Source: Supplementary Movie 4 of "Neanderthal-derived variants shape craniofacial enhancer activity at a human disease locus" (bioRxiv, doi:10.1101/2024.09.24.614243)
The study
The authors use zebrafish reporter lines to study EC1.45, a human enhancer cluster far upstream of SOX9 whose deletion is linked to a lower-jaw disorder, and compare its human and Neanderthal versions during face development.

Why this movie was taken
It is part of the basic description of the human enhancer. One live, anaesthetised embryo, Tg(HuP1P2:GFP) crossed to Tg(sox10:mRFP), was filmed with its tail held in agarose and its head free, at 28.5°C, with PTU to block pigment. eGFP (green) reports activity of the human Peak1-2 enhancer, though the protein may outlast that activity. Membrane-bound mRFP (magenta) marks sox10-expressing cells: cranial neural crest and the precartilaginous condensations that form the facial skeleton. Panels, judged from the frames: green, magenta, merge, and merge over transmitted light. The view appears ventral, but this is not stated. Each frame is a maximum intensity projection of a confocal z-stack, one every 60 min; the printed clock runs from 54 to 98 hpf. Scale bar 100 µm.

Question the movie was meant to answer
Where in the head is the enhancer reporter signal relative to the sox10-marked tissue, and what, if anything, happens to each signal over time?

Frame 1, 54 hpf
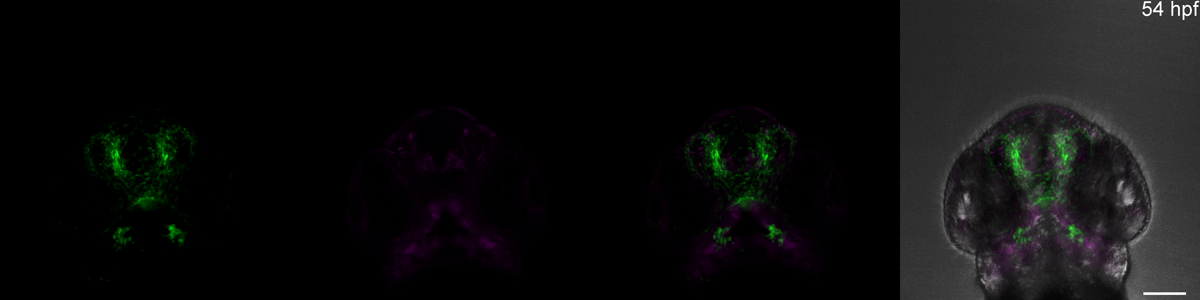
The zebrafish face is built by cranial neural crest cells, which migrate from the dorsal neural tube into the frontonasal region and pharyngeal arches. There some condense, switch on cartilage genes under Sox9, and differentiate into chondrocytes of the upper face and jaw. Distant enhancers help set where and when SOX9 is expressed. Here human Peak1-2 drives eGFP, so the fish's own transcription factors show which cells can read the human sequence. Because eGFP is stable, it may persist after the enhancer goes quiet. The sox10 reporter marks crest cells and precartilaginous condensations.

At 54 hpf the enhancer reporter is already on in a restricted part of the face. Many small, elongated GFP-positive cells lie between the eyes in two bilateral streams, curving around what are probably the olfactory organs and converging at the midline just in front of the presumptive mouth. These are probably frontonasal mesenchyme. Two compact clusters sit farther back, on either side of the mouth, probably in the first arch near the forming jaw. The sox10 reporter is still faint and diffuse, with a midline patch at the front of the mouth, where the palate cartilage (ethmoid plate) should form, and bands diverging from it along the mouth into the arches. The back of the GFP bridge overlaps the midline patch and the paired clusters border or overlap the bands, but a projection cannot prove co-expression within cells.

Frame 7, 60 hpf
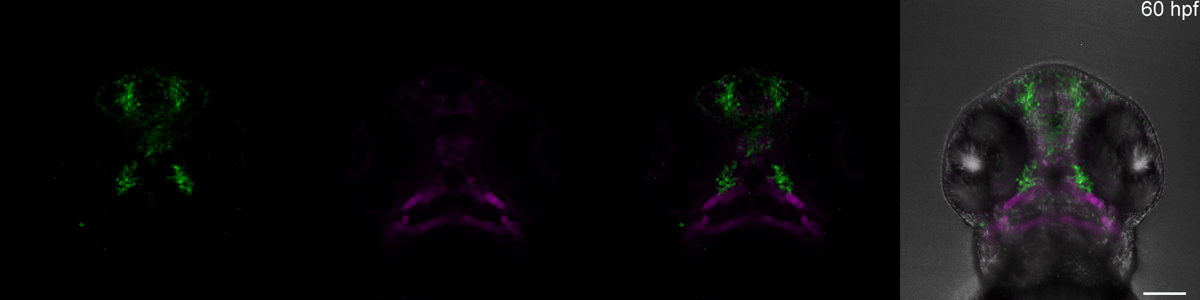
Crest cells in the first two arches are now organising into the jaw skeleton. From about 56 hpf, the diffuse sox10 bands sharpen into two transverse bars, the front one brightening first at its sides. By 60 hpf the rear bar is probably the forming ceratohyals. In the front, first-arch bar the bright lateral segments are probably the palatoquadrates and the dimmer middle the future Meckel's cartilages, elements known to appear at 53–55 hpf (PMC4601018). Condensing cells packing their labelled membranes together, along with mRFP build-up, would explain the rise. At the front of the mouth a midline sox10-positive patch also grows more distinct, probably the future ethmoid plate.

The paired enhancer-reporter clusters persist and lengthen obliquely toward the midline. They sit mainly along the front edge of the anterior bar, with little overlap; they may be perioral or maxillary mesenchyme. The strongly sox10-positive bars are almost free of GFP, so the enhancer is not simply reading out cartilage formation.

The bright midline GFP bridge loosens into scattered cells, many of them overlying the sox10-positive midline patch, as expected if some frontonasal crest is entering the palate. The frontonasal streams lose over a third of their signal. Cell dispersal or falling enhancer activity could do this, but the head is also straightening, which changes the projected depth.

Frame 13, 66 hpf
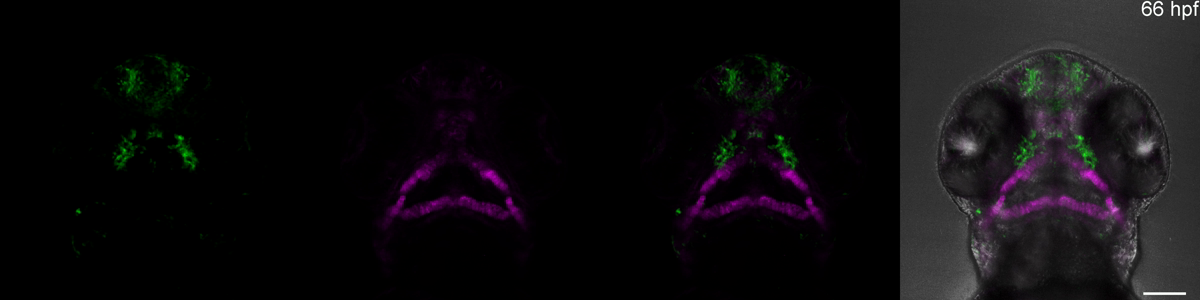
The jaw condensations are now becoming cartilage rods. The first-arch bars brighten and their limbs steepen into an arch whose tip extends forward, while the ceratohyals brighten and gain fine cross-striations. The striations fit chondrocytes flattening and stacking into single file, the convergent extension known to shape zebrafish cartilages (PMC11343588); individual cells are not resolved here. A bright swelling partway along each limb probably marks the future jaw joint, with the dimmer Meckel's cartilage in front of it and the brighter palatoquadrate behind. A narrow sox10-poor break then separates the palatoquadrate from a short bright element near the outer end of the ceratohyal, probably the hyosymplectic. A thin gap keeps the ceratohyals apart at the midline.

The enhancer-reporter clusters stay just in front of the Meckel's segments, their rear ends reaching toward the probable jaw joints, and shift forward with the arch; the rods remain largely GFP-free. From about 61 hpf a thin transverse row of GFP-positive cells becomes distinct at the front of the mouth. It is the rear edge of the former midline bridge, and it lies within the sox10-positive midline patch, so these cells are probably in the forming ethmoid plate. Farther forward, frontonasal GFP keeps fading, by about a third since 60 hpf, although continued head straightening may contribute.

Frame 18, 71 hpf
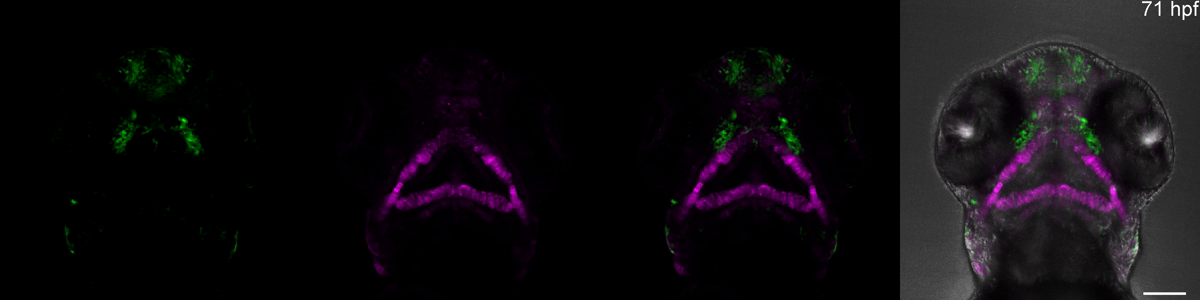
The jaw arch is lengthening forward, and its two limbs now converge as a narrower, steeper wedge. Cross-striations have become clear along the limbs as well as the ceratohyals. This fits chondrocytes stacking into single file, which lengthens a rod without requiring many new cells. The front segments, probably Meckel's cartilages, stay dimmer than the palatoquadrates behind the jaw-joint swellings, so they may be less mature or lie at a different depth. The ceratohyals hold their position and remain separate at the midline.

As the jaw tips advance, the enhancer-reporter clusters come to lie along the outer flanks of Meckel's cartilages rather than simply in front, and still end near the probable joints. GFP and the sox10 reporter in the jaw occupy largely adjacent territories, favouring perioral or maxillary mesenchyme over jaw chondrocytes. The transverse GFP row thins to a few slender cells and specks near the rear of the presumed ethmoid plate, where the advancing jaw tip begins to overlap it in projection; other cells of the row probably lost signal or dispersed. Frontonasal GFP continues to dim while the flanking clusters persist, suggesting region-specific loss of activity, though eGFP stability delays the readout. Small GFP spots along the rear sides of the head could be autofluorescence.

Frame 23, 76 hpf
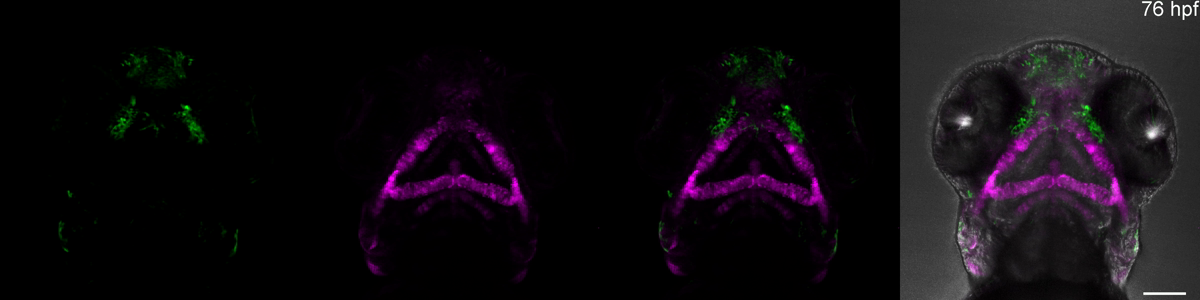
Skeleton-building spreads beyond the first two bars, while the flanking enhancer-reporter clusters barely change. Meckel's cartilages, in front of the jaw-joint swellings, gain sox10 reporter and now show cross-striations, so chondrocytes there are probably catching up with the more mature palatoquadrates; this supports later maturation over a mere depth effect. Fainter elements emerge gradually: a midline patch just in front of the ceratohyal junction, probably the basihyal, and paired bands behind the ceratohyals, probably the first ceratobranchials. Another faint pair inside the jaw arch converges forward toward the presumed ethmoid plate, so it is probably the deeper trabeculae of the palate. Rising mRFP in new condensations fits best, although slight changes in depth could help.

The basihyal and ceratobranchials gain no obvious GFP. The enhancer-reporter clusters keep flanking Meckel's cartilages, and frontonasal GFP, weak and speckled, drops further. A few slender GFP-positive cells persist near the midline by the jaw tip, where the trabeculae appear to meet the ethmoid plate. They are probably part of the palate skeleton or its immediate covering, the exception to the otherwise GFP-poor cartilages.

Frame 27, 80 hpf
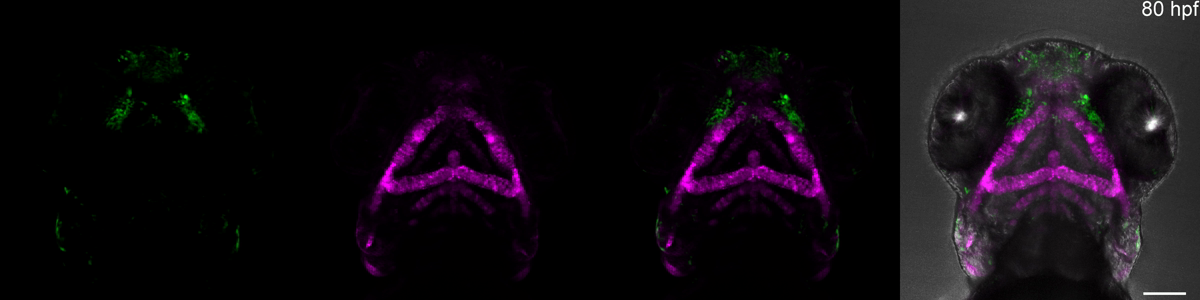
The facial skeleton is now adding elements along the midline and farther back, while the larger first- and second-arch rods keep their arrangement; the palatoquadrates behind the probable jaw joints lengthen modestly. The presumed basihyal grows from a faint patch into a distinct, rounded knob projecting forward from the ceratohyal junction, gradually gaining sox10 reporter. Crest-derived cells there are probably condensing and starting to become chondrocytes. The first ceratobranchials also brighten, and a faint spot emerges behind one of them, perhaps the start of a more posterior arch's cartilage. This fits the roughly front-to-back maturation known for zebrafish pharyngeal cartilages. Meckel's tips remain separated by a dim midline zone, so their joining region is still less mature or deeper.

The enhancer reporter holds its layout: flanking clusters beside Meckel's cartilages, losing only a few percent of their signal, and slender midline cells at the presumed palate. The frontonasal speckles weaken by about a quarter, so the two regions continue to diverge. The growing basihyal gains no visible GFP, so a new condensation again forms without detectable reporter. Persistent GFP in the clusters could reflect continued activity or simply stable protein.

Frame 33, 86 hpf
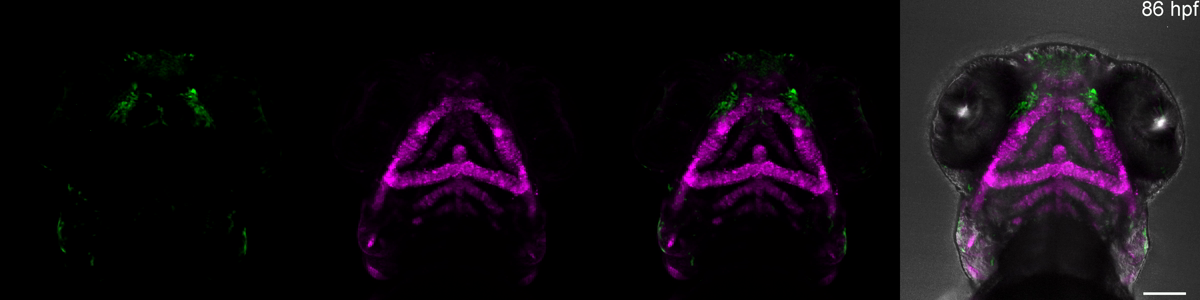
Meckel's cartilages are now closing the front of the lower jaw. The dim midline zone between their tips gradually gains sox10 reporter until the limbs form a nearly continuous, blunter arch. Crest-derived cells at the future symphysis are probably differentiating late, which supports the earlier idea of an immature tip. The projection cannot show whether the two rods have actually joined. Behind the joint swellings the palatoquadrates lengthen a little, from about 130 to 145 µm in projection, helping carry the jaw forward. The basihyal becomes brighter and rounder, while a second, shorter pair of bands becomes clearer behind the first ceratobranchials and the small posterior spot strengthens, extending the front-to-back sequence.

The flanking enhancer-reporter clusters persist outside the jaw rods but lose about a tenth of their signal, and the newly filled midline gains no obvious GFP, so this last-forming part of Meckel's cartilage matures without detectable reporter. From about 82 hpf the slender midline GFP-positive cells hold their place near the trabecular junction while Meckel's tip moves ahead, so they now lie well behind it, as expected if they belong to the roof of the mouth. Frontonasal GFP falls by nearly half, to a thinner, dimmer strip. Because the front of the head shortens in view, foreshortening probably adds to any real loss of signal.

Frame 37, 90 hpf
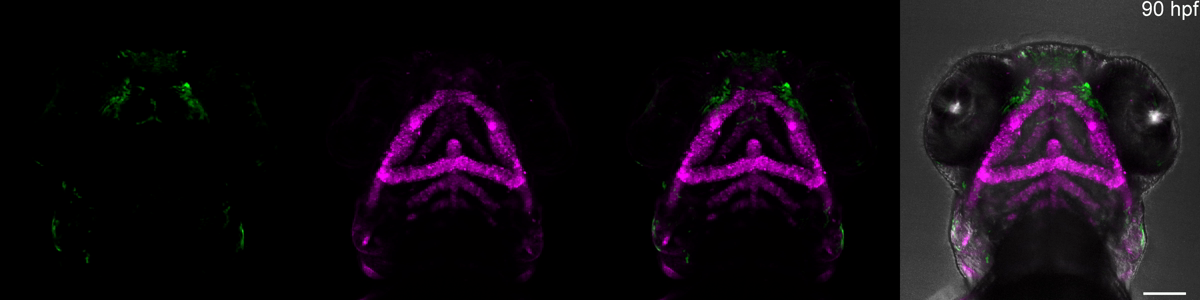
The lower-jaw skeleton is now consolidating rather than changing shape. Around the future symphysis, sox10 reporter fills in slightly further, so Meckel's cartilages form a blunter, more continuous arch. Late chondrocyte differentiation would explain this, although fusion still cannot be judged. The basihyal remains a bright, rounded knob with little further growth. Behind the ceratohyals, a midline strip between the ceratobranchials becomes a little easier to see, probably the basibranchials that will link the arches. A faint counterpart to the posterior spot also shows on the opposite side, suggesting that this arch is maturing in both halves.

The flanking enhancer-reporter clusters and the frontonasal strip lose signal more slowly than before. The few slender midline GFP-positive cells keep their place where the trabeculae converge on the presumed ethmoid plate, while Meckel's leading edge moves on, widening the separation from about 70 to 80 µm. The lower jaw is therefore probably advancing beneath cells of the palate, the crest-derived cartilage that roofs the larval mouth (PMC3426487). This projection alone cannot confirm their depth.

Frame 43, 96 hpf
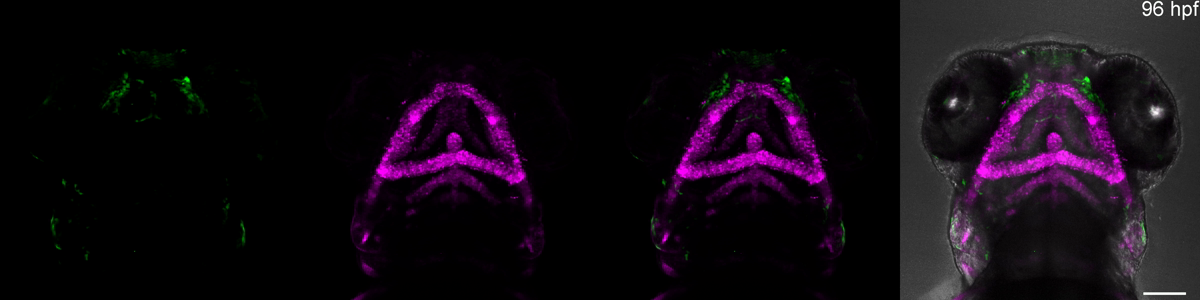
The lower-jaw skeleton is now nearly in a holding state, with no new condensation appearing and only slight forward growth or movement. Meckel's arch and the basihyal edge forward together, while the slender midline GFP-positive cells stay almost in place, so Meckel's leading edge gains roughly another 10 µm on them. That supports their placement in the ethmoid plate region, with the lower jaw advancing beneath them. The sox10 reporter stays strong in the first- and second-arch rods. The first ceratobranchials gain a little signal where they meet at the midline but not along their lengths, and the rearmost bands look slightly weaker, perhaps because of depth, so the front-to-back sequence is not visibly progressing here.

The flanking enhancer-reporter clusters travel forward with Meckel's arch but remain outside it, as expected of soft tissue around the mouth that moves with the jaw. They lose about a tenth of their signal and the frontonasal strip about a third, so the slow decline continues, partly through foreshortening of the strip; stable eGFP cannot show when activity fell.

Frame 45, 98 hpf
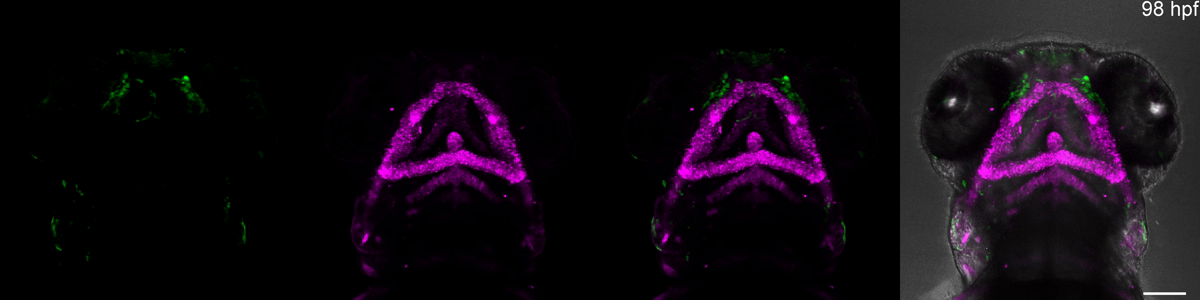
The main facial skeleton and the enhancer reporter hold nearly steady over these two hours. Meckel's arch, the basihyal and the ceratohyals keep their outlines and sox10 signal, and the gap between the jaw tip and the slender midline GFP-positive cells no longer widens. Only the rearmost pharyngeal bands fade further, probably because they lie deeper or leave the imaged range. Two hours is too short to say that growth has stopped, because chondrocytes could still be enlarging, which is the main source of growth known for the larval jaw joint (PMC9296026), or laying down matrix.

GFP-positive cells still flank the front of Meckel's arch, with a thin frontonasal strip ahead of them, and the slow thinning is too slight to judge over this interval. Over the whole movie, sox10 signal builds up in the cartilages while GFP shrinks from a broad frontonasal domain to a thin strip, the perioral clusters and a few cells at the presumed ethmoid plate. Low mRFP in the GFP-positive clusters does not exclude a crest origin, since crest-derived mesenchyme outside cartilage can lose sox10 expression. Whether the enhancer is still active there remains open because eGFP is stable.

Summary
Cranial neural crest cells build the larval face by condensing and becoming chondrocytes, while the human Peak1-2 enhancer marks the cells that can read its sequence. At 54 hpf, enhancer-driven GFP fills two frontonasal streams, a midline bridge and paired clusters beside the presumptive mouth; sox10 reporter is faint and diffuse. By 60–66 hpf, crest cells have organised into ceratohyals and a first-arch bar, probably Meckel's cartilage in front of each jaw-joint swelling and palatoquadrate behind it. The rear of the GFP bridge lies over a sox10-positive midline patch, probably the ethmoid plate, and thins to a few slender cells that persist there. The jaw limbs then lengthen forward, and cross-striations by 71 hpf fit stacking chondrocytes. The probable basihyal and ceratobranchials emerge around 76–80 hpf, and sox10 signal fills Meckel's midline tip by 86–90 hpf. Meanwhile frontonasal GFP fades, most clearly before about 86 hpf, whereas the paired clusters hold to about 76 hpf, then lose roughly a third of their signal by 98 hpf as they shift forward. From 96 to 98 hpf the pattern nearly holds. The enhancer therefore marks frontonasal mesenchyme, including probable palate cells, and perioral or maxillary mesenchyme beside the jaw, although stable eGFP can outlast its activity.

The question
The movie answers clearly at tissue scale, partly at cell scale. At 54 hpf, GFP lies in frontonasal tissue, in a midline bridge overlapping a faint sox10-positive patch, and in paired clusters bordering or overlapping diffuse sox10-positive bands. From 66 hpf, the clusters lie in front of, then flank, Meckel's cartilages, ending near the probable jaw joints; strongly sox10-positive jaw rods stay largely free of GFP, with limited overlap at their edges. The main exception is the presumed ethmoid plate, where GFP-positive cells overlie weaker sox10 signal throughout. Sox10 signal intensifies and spreads to new cartilages, while frontonasal GFP shrinks to a thin strip and the perioral clusters persist. Projections cannot settle co-expression, head straightening and foreshortening contribute to apparent loss, stable eGFP hides when activity ended, and only one embryo is shown.

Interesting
First, new lower-jaw and pharyngeal cartilages, including the basihyal and Meckel's tip, form without detectable GFP, whereas the presumed palate keeps a few GFP-positive cells. This human sequence may act mainly in neighbouring mesenchyme, or in progenitors before the movie begins, rather than in differentiating chondrocytes. The exclusion from the jaw rods is fairly certain, its meaning is not. Crest lineage tracing, earlier imaging and sox9a co-staining in single optical sections would test it.

Second, frontonasal GFP declines far more than perioral GFP. The two populations may supply different regulators, or frontonasal cells may disperse, divide more or change depth. I am moderately confident of the difference, less of its cause. A destabilised reporter or nascent gfp RNA would time activity; tracking cells in three dimensions would test dispersal and depth.

Third, slender GFP-positive cells left from the midline bridge stay where the trabeculae meet the ethmoid plate, while Meckel's leading edge, about 40 µm ahead of them at 80 hpf, is about 95 µm ahead by 96 hpf. Frontonasal crest passing medial to the eye is known to build the ethmoid plate (PMC3426487), so these are probably enhancer-marked palate cells over which the lower jaw advances. Their location is fairly secure; whether they are chondrocytes or cells covering the cartilage is not. Single optical sections, photoconversion and cartilage markers would establish fate.

